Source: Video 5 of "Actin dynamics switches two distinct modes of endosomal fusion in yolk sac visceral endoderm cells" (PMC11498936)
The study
The authors image living whole mouse embryos (E8.5), whose yolk sac visceral endoderm cells have very large endocytic vesicles. They film how late endosomes fuse with each other or with lysosomes, and use drugs to test what actin filaments do in this.

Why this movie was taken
It is one of the drug-treatment movies. The embryo was pretreated for 5 min with 1 µM jasplakinolide, a cell-permeable drug that stabilises actin filaments, and the drug was kept in the medium during filming. Vesicles were pulse-labelled with Alexa Fluor 488-transferrin (green), an endocytosed cargo that marks vesicle contents; actin is not labelled. Confocal view; in the matching figure the plane is 1–6 µm below the apical surface, where late endosomes lie, and filming starts 5 min after labelling and lasts 400 s. Time-lapses in the paper were 40 images, 5 or 10 s apart, at room temperature; the interval for this file is not stated and no clock is printed. Scale bar 10 µm.

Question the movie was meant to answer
How do the labelled vesicles behave, and do they fuse with one another, when actin filaments are stabilised?

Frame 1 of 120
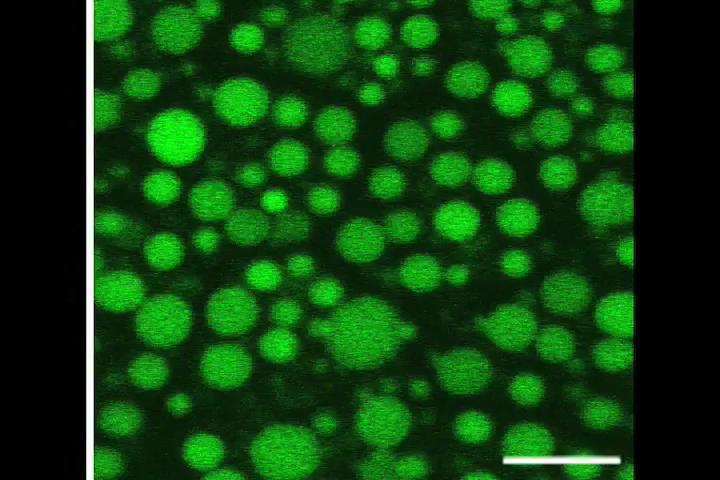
The visceral endoderm cells of the yolk sac feed the embryo by taking up maternal proteins at their apical surface, in part through scavenger receptors, and passing them through endosomes to large lysosomes. Transferrin taken up minutes ago now fills the lumens of many separate, round endosomes, roughly 1.5 to 6 µm across, large enough for single fusions to be followed. Their roundness suggests membranes under tension around fluid contents, while the unlabelled gaps are cytoplasm and any organelles the cargo has not reached, probably including lysosomes.

Endosomes mature and grow by docking and merging, and the merged membrane must then round up. Actin filaments on or around them could push, hold or reshape these membranes. Jasplakinolide stabilises filaments and slows their turnover, so the movie asks whether fusion still proceeds and how. Actin itself is not visible.

At this starting point the endosomes differ in brightness, reflecting different cargo concentrations or, for the faint, soft-edged ones, a position partly out of the plane. Several touch, and one of the largest carries a small vesicle on either side. These may be docked, fusing or merely overlapping; one frame cannot say. True fusion should mix the contents and leave one larger vesicle.

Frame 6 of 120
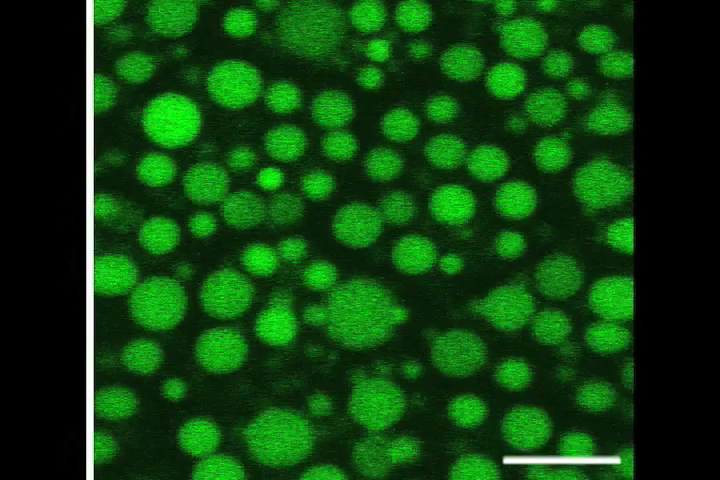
Two endosomes appear to have begun fusing. Below the centre-left cluster, a bright endosome and the smaller, dimmer one beside it, separate at the start, now share one continuous outline, with the smaller reduced to a faint cap on the larger. Their membranes have probably opened a pore that lets the contents mix, but overlap in depth remains possible until the cap is absorbed and the larger endosome rounds up. If confirmed, stabilised filaments still permit the membrane merger step.

A second process starts at once. A dim, isolated endosome above the field's centre contracts from about 3.4 to 2.8 µm across in two images while its transferrin signal rises by about a third. It stays round and has no labelled partner, so fusion with another labelled endosome is unlikely; it is probably losing fluid faster than cargo, though a shift in depth could contribute.

Most other endosomes keep their sizes and neighbours, moving together as the tissue shifts rather than by individual transport. Many touching pairs stay distinct, so contact alone does not bring quick merging. The largest endosome retains both side vesicles.

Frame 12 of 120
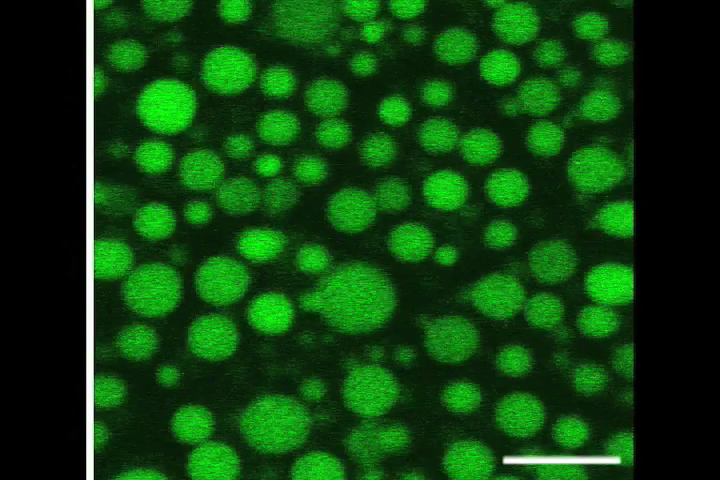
Endosomes are still fusing with filaments stabilised, and the merged membranes can round up. The bright endosome with the faint cap has absorbed it and become almost circular, which supports the earlier reading of fusion. Just above, a bright endosome about 2.9 µm across and its dimmer 2.0 µm neighbour, distinct until the last recorded step, are now one oval with evenly bright contents and a size close to that expected if their volumes add. Their pore must have widened and their lumens mixed between successive images, probably within 10 s; the oval is the merged membrane before it finishes rounding.

The largest endosome has lost its right-hand vesicle in the same step, probably by absorption, though it could have left the plane. Its left-hand vesicle joins it through a broad, tapering base, which could be an open pore or overlap in depth.

The contracting dim endosome keeps narrowing, to about 2.5 µm, and is now brighter than most of its neighbours. It stays round with nothing labelled merging into it, so steady loss of fluid suits it better than a change of depth. Most touching pairs remain separate, so docking still outlasts merging.

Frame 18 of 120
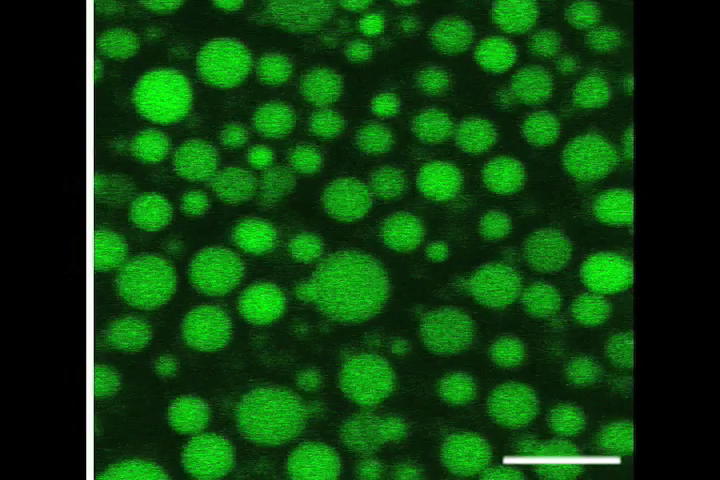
The fused endosome above the bright one has nearly finished rounding: its oval outline is again as round as the larger partner was before fusion, and its brightness remains even. The merged membrane therefore relaxes within one or two images of mixing, probably 10–20 s, with filaments stabilised. Tension in the membrane could supply the force, though actin's contribution cannot be seen.

The contracting endosome above the field's centre has narrowed further, to about 2.1 µm, and its transferrin is now among the brightest in the field. From the start its brightness has risen about one and a half times while its volume, if it is a sphere, has fallen about fourfold. It is therefore probably losing some cargo along with fluid and membrane, perhaps into an unlabelled organelle, although blur through a small sphere also lowers its apparent brightness.

Small partners of large endosomes stay ambiguous. The largest endosome keeps its left-hand vesicle, so an open pore drawing it in is less certain. A dimmer endosome toward the upper right briefly tapered toward its small neighbour, but a faint bump persists. Many touching pairs remain distinct, and the unequal pair near the bottom keeps its brightness difference, arguing against free mixing of contents.

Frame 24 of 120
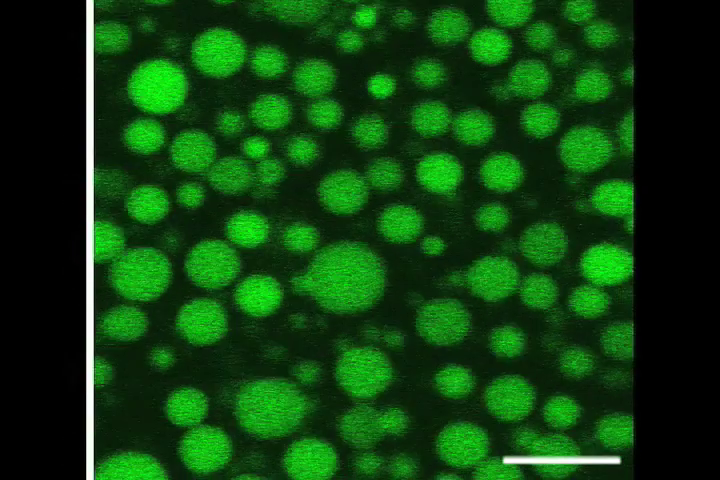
A second endosome contracts, while no clear new fusion between labelled endosomes occurs. In the left cluster, a broad, dim endosome more than 3 µm across gives way between consecutive images to a round, brighter one of about 2.2 µm lying inside the area it had filled. Its touching neighbour neither grows nor brightens, so fusion between those two is unlikely. The step is abrupt enough for another vesicle to have replaced it in the plane, but the endosome above the field's centre made the same change gradually, so rapid contraction with concentration of transferrin is the likelier reading. A faint haze remains where the rest of it lay.

That earlier endosome now holds steady as a compact, bright sphere about 2 µm across. Contraction therefore pauses or ends before the cargo goes.

Most touching neighbours remain docked or merely adjacent, keeping their own sizes and brightness. The unequal pair near the bottom still has different contents, again arguing against an open pore between them. The largest endosome's left side keeps its taper, which could be slow absorption or a docked vesicle shifting in depth.

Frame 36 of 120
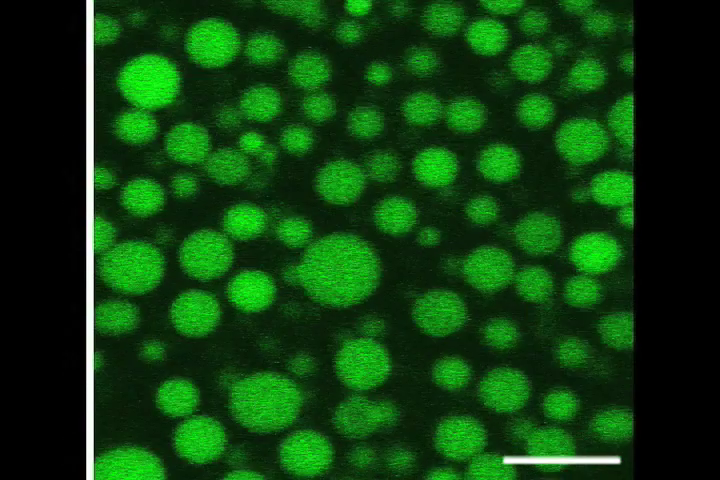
Contracted endosomes now start to lose their cargo. In the left cluster, the newly compacted endosome narrows to about 1.5 µm and brightens, then within two or three images stretches into an irregular streak and fades to haze. The endosome above the field's centre also loses about a quarter of its brightness while staying round and compact. Large neighbours keep their brightness, so a general focal shift does not explain both; small vesicles could still sink singly, but the streak suggests cargo spreading into another compartment, perhaps an unlabelled lysosome, or collapse of the endosome into tubules.

The unequal pair near the bottom looks more even in its last step, but not through mixing: the smaller, brighter partner suddenly dims by about a quarter while the larger endosome stays as it was. The partner has probably slipped partly out of the plane, and the two are best read as still unfused.

Most docked neighbours keep separate lumens over these four images, probably 40 s. The large lower-left endosome and a bright one right of centre each lose a small bump and look more circular; absorption is possible, but faint vesicles near the second make separation in depth as likely.

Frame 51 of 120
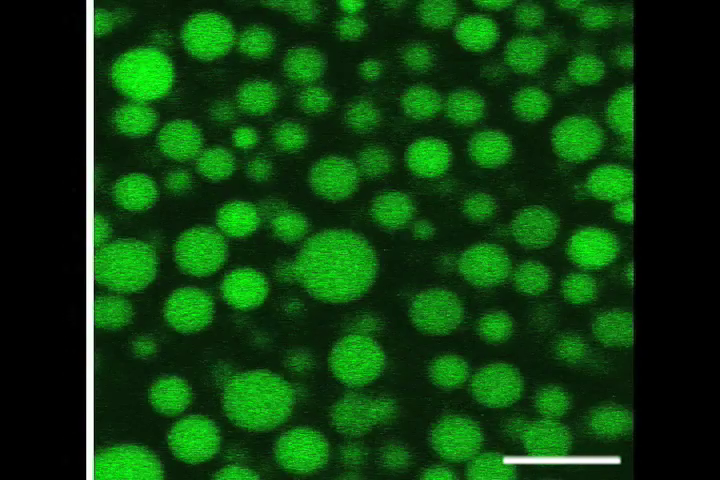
A third endosome begins to contract, while fusion between labelled neighbours has stalled over these five recorded images, probably 50 s. In the left cluster, the dim endosome beside the one that dispersed keeps its size, just over 3 µm, until the last step, then narrows to about 2.7 µm as its transferrin brightens by about a quarter. No labelled partner has been absorbed, and fusion should enlarge it, so this probably starts the same loss of fluid and membrane seen in its two predecessors; a vesicle replacing it in the plane is less likely. Beside it, the faint diffuse signal becomes a small, faint round vesicle, either one rising into the plane or what the dispersed endosome left behind.

The earlier endosome above the field's centre keeps fading without becoming irregular, so it may be draining slowly or sinking out of the plane.

The unequal pair near the bottom still has two lobes and unchanged brightness, as expected for two vesicles overlapping rather than sharing contents. The largest endosome keeps its left-hand taper. The endosomes mostly drift together with the tissue, with little sign of individual transport.

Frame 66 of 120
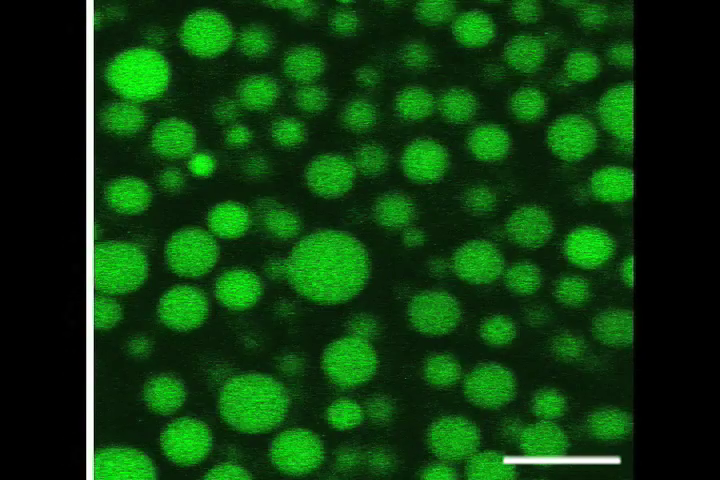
Endosomes are shrinking and concentrating their cargo rather than fusing with one another. In the left cluster, the small endosome that had begun to brighten contracts from about 2.7 to 2.0 µm across over five images, staying round as its transferrin signal rises steadily by about half. A vesicle leaving the plane should dim, and a replacement should appear abruptly, so neither explains this. In macrophages, macropinosomes shrink and concentrate cargo when ions leave and water follows, and shedding vesicles alone cannot reduce volume this way (PMC9203271). Here the surplus membrane must also go, perhaps into fine tubules or an unseen lysosome. Since contraction began, the volume has fallen almost fourfold but brightness has not quite doubled, so some transferrin is probably leaving too, unless blur hides it.

The dim endosome of the unequal pair near the bottom does the same in the last two images, from about 3.9 to 2.6 µm, while its faint partner stays separate and unchanged in place. The partner is therefore not its recipient.

The largest endosome's side vesicle persists, faint and distinct. Shrinkage continues with filaments stabilised, while no clear fusion between labelled endosomes occurs.

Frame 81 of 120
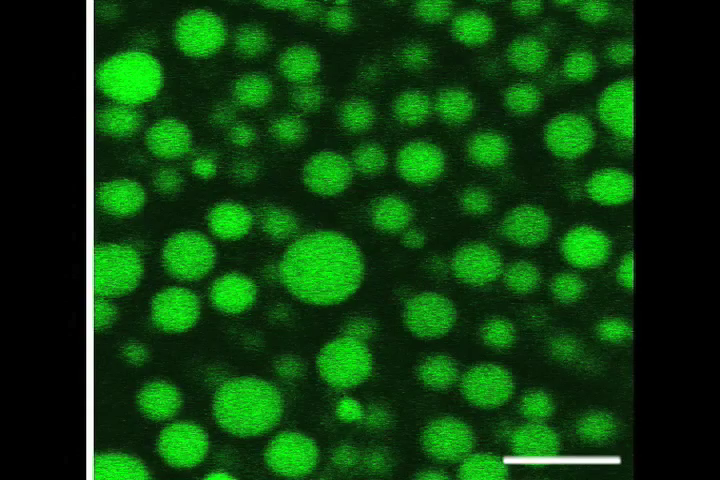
Endosomes at separate sites follow the same course of shrinking while their transferrin becomes more concentrated, which strengthens the reading that this is a regular step. The bottom endosome, beside its faint former "partner", contracts from about 2.6 to 2.1 µm and brightens, most of it early. A dim endosome near the right edge joins in, narrowing from about 3.2 to 2.1 µm over four images while its signal rises by nearly half. It does so gradually and stays round, so replacement in the plane is unlikely.

The left-cluster endosome, ahead of both, scarcely narrows below 2 µm, then dims over the last three or four images, even though the display brightens slightly at the end. Fluid loss alone cannot explain that fading. It may be sinking out of focus, as several small neighbours also dim, or losing cargo. A faint haze appears beside it and beside the bottom endosome, so transfer into an unlabelled organelle, perhaps a lysosome below the plane, is a guess worth keeping. The first endosome to contract, above the field's centre, has by now nearly vanished.

Docked neighbours elsewhere keep separate contents, and no clear fusion between labelled endosomes occurs.

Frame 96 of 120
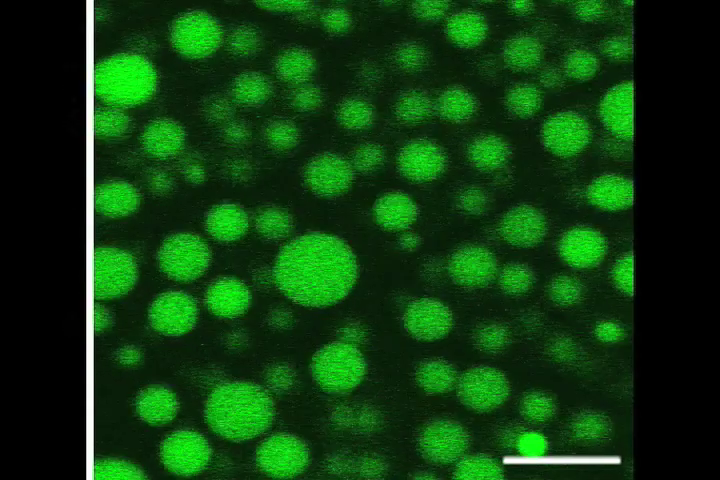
Endosomes continue to lose volume and concentrate their cargo, and the bottom endosome now repeats the loss of cargo seen earlier in the left cluster. Its shrunken, bright form loses its round outline over about two images, becoming irregular, then fades to faint, diffuse patches. The left-cluster endosome also fades further. Large neighbours keep their brightness and focus, so a general focal shift or bleaching cannot explain both losses, though each small vesicle could still have sunk individually.

A new endosome near the scale bar follows the early part of this course: it contracts from more than 4 µm across to roughly 2.6 µm over about three images, staying round and becoming very bright. The one at the right edge is now compact, about 1.9 µm across, and keeps its cargo.

The likeliest cause is fusion with unlabelled lysosomes. In the same study's untreated film taken 15 min after labelling, late endosomes also shrink and disappear, and the authors attribute this to fusion with lysosomes below the plane. Here the lysosomes are unseen, so the match is indirect: membrane, fluid and some transferrin may pass across during contraction, with the rest released when the endosome collapses. No clear fusion between labelled endosomes occurs.

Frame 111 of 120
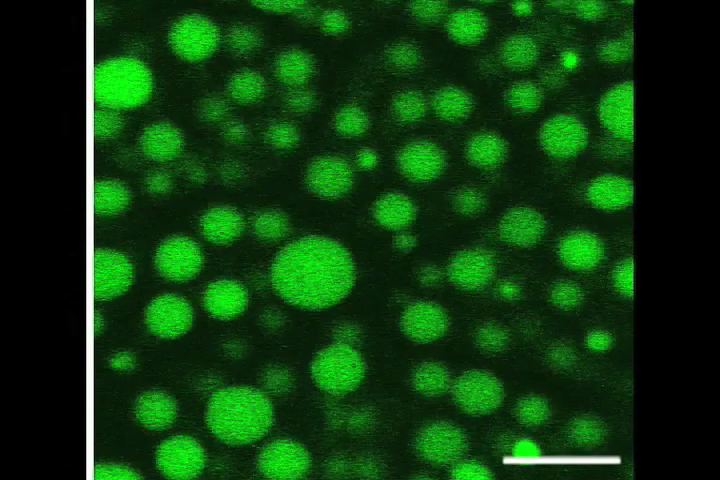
Shrinking spreads to three more endosomes, so it is a common, unsynchronised step rather than a few odd cases. One near the upper right stays round as it contracts from about 2.5 to 1.5 µm over the last three or so images and becomes very bright. If spherical, it has lost more than three-quarters of its volume and roughly two-thirds of its surface, so membrane as well as fluid must leave.

The other two sit beside larger labelled endosomes. Both contract over a few images, from about 2.5 µm to 1.6–1.7 µm, and one pulls clear of its neighbour's outline. One brightens clearly but the other hardly does, so cargo can leave nearly as fast as fluid. Neither neighbour grows or brightens, which argues against absorption by it. An unseen lysosome or fine tubules remain likelier recipients, though this is a guess.

The compact endosomes near the scale bar and right edge barely change, while the left-cluster one fades to haze. Concentrated cargo can therefore persist for many images, about ten at the right edge, before any loss. No clear fusion between labelled endosomes occurs.

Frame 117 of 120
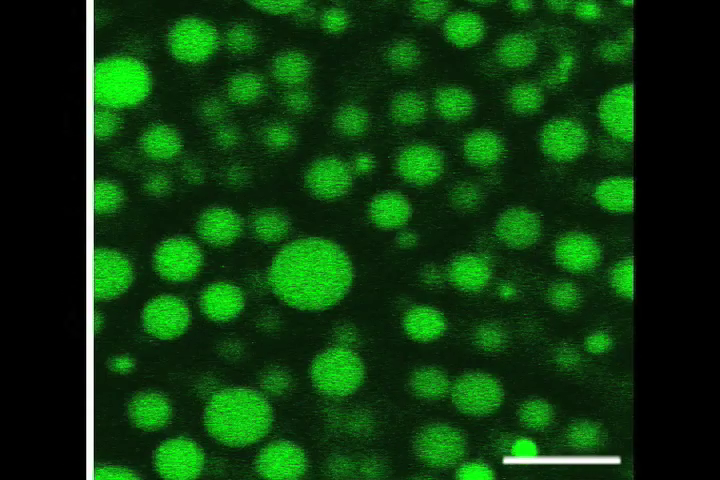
The compact endosome near the upper right now loses its concentrated cargo, repeating the course of the bottom endosome. Over two recorded images, probably 20 s, its small, bright sphere dims, develops a tail and becomes an elongated, irregular patch trailing into faint haze. Large neighbours stay sharp, so a general focal shift cannot explain this, and simple sinking should not give a tail. The cargo is probably spreading into an unlabelled compartment, perhaps a lysosome, although collapse into tubules would look similar. It held its compact form only briefly, whereas the one near the scale bar remains round and bright, so the delay before release varies.

Two larger endosomes right of centre are also shrinking and brightening. Both had been narrowing slowly and now reach about 3.1–3.2 µm, from 3.8–3.9 µm earlier, with one making its clearest step in the last image. Shrinkage is therefore not confined to small endosomes. With filaments stabilised, shrinkage and apparent release still proceed, while labelled neighbours show no clear fusion with one another.

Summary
Visceral endoderm cells swallow maternal proteins and pass them through endosomes that normally merge with one another and with lysosomes. Here transferrin marks endosome contents while jasplakinolide stabilises actin. The file holds 40 images, each repeated about three times; times assume 10 s per image, which fits a 400 s film.

By about 40 s (frames 1–12), two bright endosomes each merged with a smaller neighbour, their contents evened out, and the products rounded within about 20 s (frame 18). The largest endosome probably absorbed one side vesicle. After that, touching neighbours stayed separate to the end.

From the first image, individual endosomes also shrank while staying round, usually as their transferrin brightened. One above the field's centre led (frames 1–18), one in the left cluster followed (from frame 24), and at least seven more did so at different times (frames 51–111). Five of these nine later faded, three of them becoming irregular or streaked, as if releasing cargo into an unlabelled compartment; the others were still compact at the end. Most large endosomes stayed round and drifted with the tissue, though two had begun to shrink.

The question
The movie answers partly. With filaments stabilised, labelled endosomes can still fuse with one another: the two unequal pairs in frames 1–18 merge, mix and round up, so rapid filament turnover is probably not essential for those steps. Such fusions are few, and many contacts persist without mixing. The commonest behaviour is shrinkage followed by fading. In the same study's untreated film at 15 min after labelling, this course is attributed to fusion with lysosomes below the plane, so that route probably stays open too.

The movie cannot say whether the drug slows, speeds or alters fusion. The untreated film at 5 min shows at least four fusions between labelled endosomes, spread over most of its length, and little shrinkage; but it is one film with larger endosomes. There is no actin or lysosome marker here, no proof that filaments were stabilised, and only one plane.

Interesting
1. Endosomes shrink while staying round, several from 3–4 µm to about 2 µm and one from 2.5 to 1.5 µm. Brightness rises only about 1.5–2 times while volume falls about five- to sevenfold in the best-followed cases. Membrane, fluid and probably much of the transferrin leave together, perhaps to a lysosome; blur in small vesicles explains part of the deficit. Water loss driven by ion efflux concentrates cargo in shrinking macropinosomes (PMC9203271) and may contribute. Shrinkage: sure; recipient: probable. Test with a lysosome dye, a membrane marker and fast z-stacks.

2. Compact endosomes lose their remaining cargo after very different delays, one within two images of compacting (frame 117), another not within at least ten. A pore may widen, or the endosome may collapse into tubules; sinking out of the plane explains some cases. Moderately sure. Test with two cargo sizes and electron microscopy.

3. Fusions between labelled endosomes stop after the first minute, whereas shrinkage runs throughout, so endosomes of different maturity probably coexist. The early fusions also coincide with the tissue's fastest drift, which may have pressed neighbours together. Low confidence, given few events. Test by varying the delay after labelling and the drug exposure separately, with vehicle controls.

